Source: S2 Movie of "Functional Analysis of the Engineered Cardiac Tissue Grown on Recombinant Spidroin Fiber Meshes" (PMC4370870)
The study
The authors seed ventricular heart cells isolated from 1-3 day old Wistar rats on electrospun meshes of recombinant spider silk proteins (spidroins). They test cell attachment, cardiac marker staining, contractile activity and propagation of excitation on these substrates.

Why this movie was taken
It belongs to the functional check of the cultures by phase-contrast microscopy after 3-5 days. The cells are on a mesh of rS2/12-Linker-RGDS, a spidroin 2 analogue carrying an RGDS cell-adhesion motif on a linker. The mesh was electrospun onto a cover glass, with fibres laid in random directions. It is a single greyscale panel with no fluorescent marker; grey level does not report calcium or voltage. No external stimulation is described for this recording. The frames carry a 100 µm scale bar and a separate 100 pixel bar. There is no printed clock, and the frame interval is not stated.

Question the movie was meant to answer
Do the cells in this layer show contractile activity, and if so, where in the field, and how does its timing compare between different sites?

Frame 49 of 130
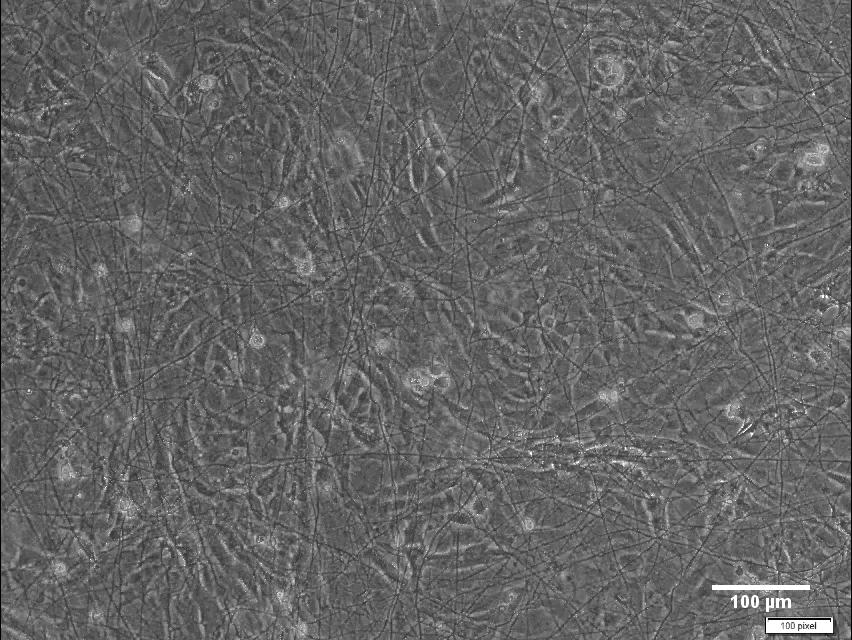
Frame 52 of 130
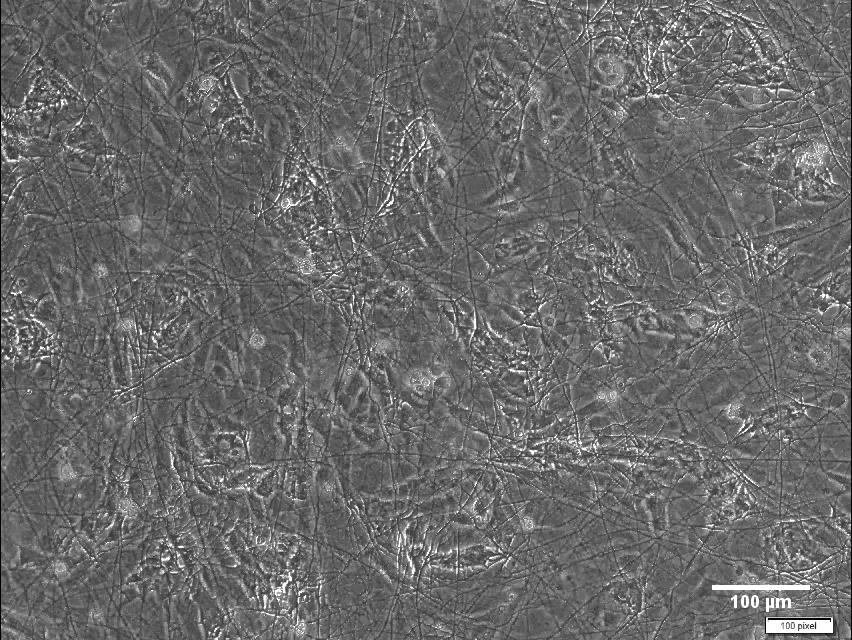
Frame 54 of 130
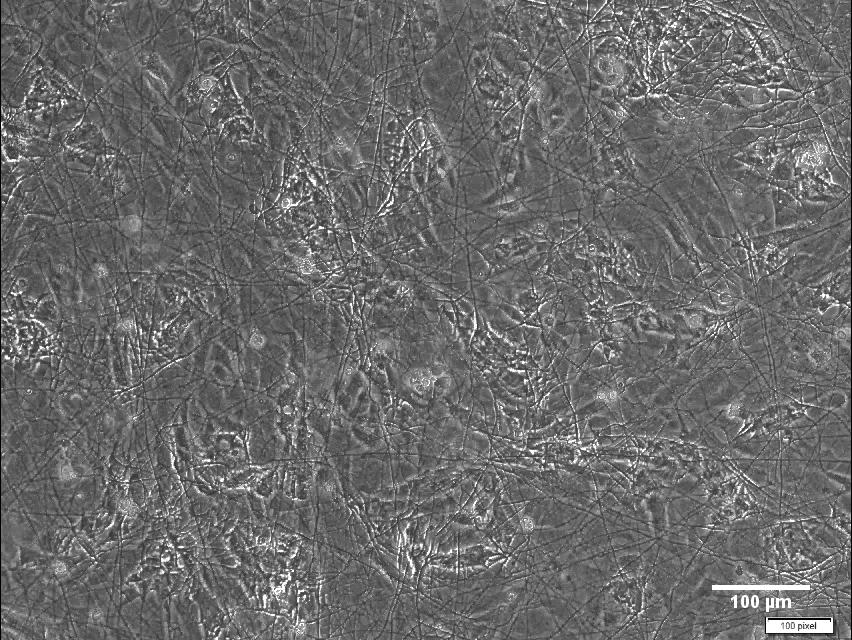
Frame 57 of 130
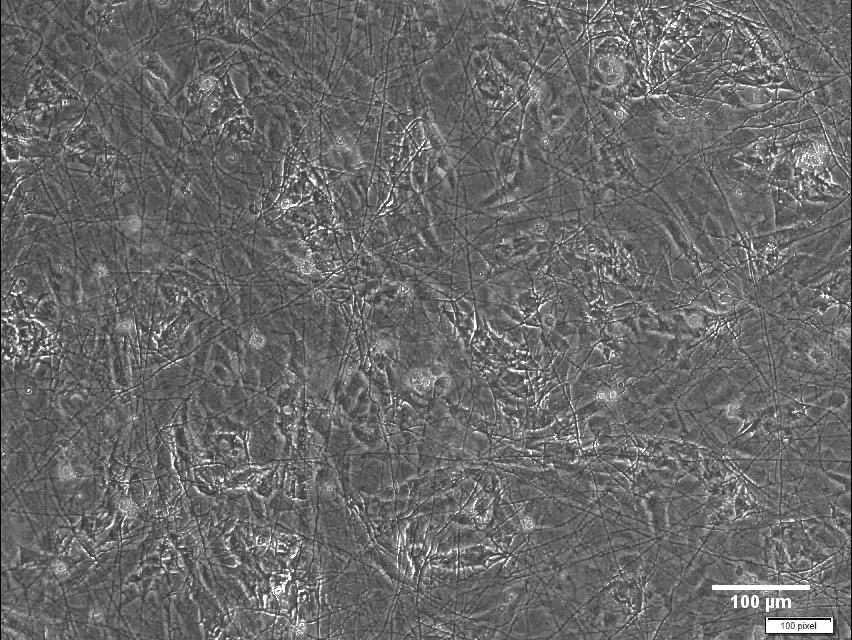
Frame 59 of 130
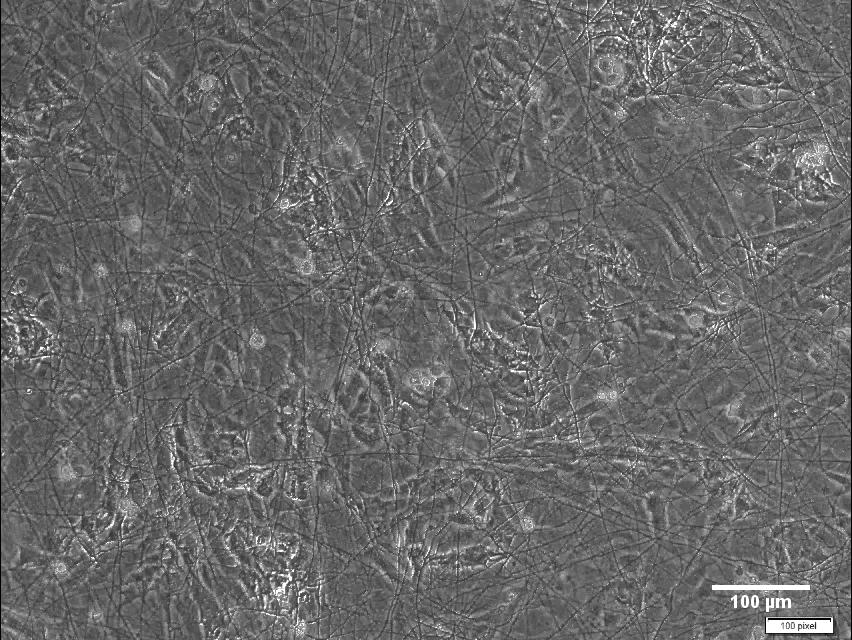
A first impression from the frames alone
Onset order changes between beats, but each site keeps its own contraction duration. Seen in frames: the bundle and far margin lead the first beat and the opposite corner leads the second, yet the corner group fades early and the upper- and lower-margin groups fade late both times. The corner group and the cluster below it are close neighbours that both start early in the second beat, but the cluster is still strongly deformed at 116 when the corner has lost more than half. This separates duration from activation order. Inference: lasting differences in action potential duration, calcium removal, crossbridge kinetics or local mesh stiffness may set duration. Sharp differences between neighbours would matter because, in established theory, uneven repolarisation can allow conduction block and re-entry; repolarisation itself is not seen.

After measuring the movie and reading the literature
Contraction length stays local but bends with activation
In one pair of beats in a sheet of rat heart cells, the place that contracted first changed while the order of relaxing stayed nearly the same: each spot kept a roughly typical contraction length, but spots that started later contracted for less time.

What is missing comes first. Only one beat pair, in one field, has a large change of start order; there is no pacing, voltage, calcium or stiffness record, frames are about 84 ms apart, and the raw movie is not available. The cause is therefore untested.

Within that limit the observation holds. In the first beat the long bundle and right margin start first; in the second they are late, and the upper left corner starts early. Timed at half height over 101 blocks of 66 um, start order is uncorrelated between beats (r 0.02), while end order (r 0.91) and duration (r 0.87) persist. The corner lasts about 8.0 frames and the cluster below about 9.0 in both beats. At frame 116 the corner has lost 42%, not more than half.

The stated rule is too simple. A repeating duration map is not enough to show that duration is kept: simulated fixed end times also gave duration r 0.79. The telling number is how far the end moves when the start moves: 0.50 (0.46-0.55), where fixed duration predicts 1 and fixed end time 0. All 12 of 12 sites measured shorten when late or lengthen when early, relative to the field mean. The bundle goes from 8.7 to 8.0 frames.

Some measurements go against a clean story. Optical flow gives slope 0.59, but start order is then partly kept (block r 0.35), only 5 of 7 sites follow the rule, and the lower margin is no longer long. Slopes range 0.33-0.72 with threshold and estimator. The two duration maps agree only moderately (r about 0.5). Contraction frames look motion-enhanced. A common waveform on the same texture nevertheless made under half the observed spread and not its pattern.

The second movie repeats the duration map in 3 of 3 beat pairs (r 0.96-0.98), but its start order hardly changes; fixed duration is excluded in 2 of 3 pairs.

Duration contrast fades within about 66 um, whereas a model cable spreads electrical differences over millimetres. I therefore infer, without proof, mainly local mechanics. The arrhythmia reading has no support in these pixels. The nearest known result is shortening of action potentials in late-activated rat myocardium; what is new is the mechanical, same-site comparison in one beat pair. The paper calls the peaks simultaneous and plots five untimed traces.

Decisive test: pace from opposite edges over many beats, recording voltage, calcium and motion, with and without a contraction blocker.

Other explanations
1. Lasting regional differences in action potential or calcium duration (first reader). For: map repeats; 46% of variance between blocks. Against: fine grain, duration shifts with activation. About 0.25 as main cause; not excluded.

2. Measurement artefact from texture and amplitude. Tested: a common waveform on real texture gave duration SD 0.25-0.48 frame against 1.05-1.1 real, correlation with the real map 0.10-0.14; amplitude and plane removed, between-beat r still 0.90. Limits: simulated difference signal reached a median 10.5, real 18.7, and its spread rose with gain; difference and flow maps agree at only r 0.42-0.53, by block 0.47-0.58. Contributes; 0.15 as main cause.

3. Fixed duration plus noise: disfavoured by slope 0.50 and the planted test.

4. Fixed end time: disfavoured by the same test, not clearly excluded in S1 beats 1-3.

5. Electrotonic compensation as in rat heart (PMC3792354): possible, about 0.25 for the compensating part. Against: changes here are tens of ms, APD dispersion there about 11 ms; but that is adult heart at faster rate.

6. Display processing: frames look motion-enhanced, differences exceed a pure warp 2.8-fold. Fixed gain does not move half-peak times; a nonlinear step could. Not testable without raw frames.

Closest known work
NEAREST: PMC3792354 (opened), rat hearts and pig wedges paced from different sites. Same: later activation goes with shorter duration (slope -1.03 rat, -0.26 pig) and the pattern follows the pacing site in rat. Differs: action potentials, across sites within a beat. LEFT AS NEW: a mechanical, same-site comparison between two spontaneous beats in a monolayer, change in duration on change in onset about -0.5, in one beat pair.

PMC7511828 (opened): hiPSC sheets, motion vectors and field potentials; contraction and relaxation waves start in different places, and relaxation follows the paced site. No per-site duration map under changed order in the passages read.

PMC4452796 (opened): neonatal rat monolayers whose activation site changes (1.3 sites on glass, 2.8 on PDMS); the order change is thus known. No per-site duration in passages read.

PMC8886216 (opened): regional synchrony and contraction-relaxation interval from videomicroscopy. PMC13492994 (opened): displacement width and asynchrony in microbundles. PMC3832584 (opened): model of electrotonic smoothing, used as a constraint.

Nine searches found no same-site mechanical version; openly licensed papers only, and papers were read in part.

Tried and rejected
- Reference from frames 39-46: contaminated by local twitches between beats; redone with medians, results little changed.
- Pure texture artefact, fixed duration, fixed offset: disfavoured by synthetic tests.
- Amplitude effect: rho 0.31; amplitude plus plane explain 12% of duration variance.
- Threshold dependence: offset r 0.84-0.90, duration r 0.82-0.87; slope varies 0.35-0.57 (instrumented 0.33-0.72), below 1 throughout.
- First flow comparison failed on missing values; repeated in checks.
- Patch-level S1 slopes diluted by noise; block values used.
- Non-spreading twitches between beats lie outside this finding and were not pursued.

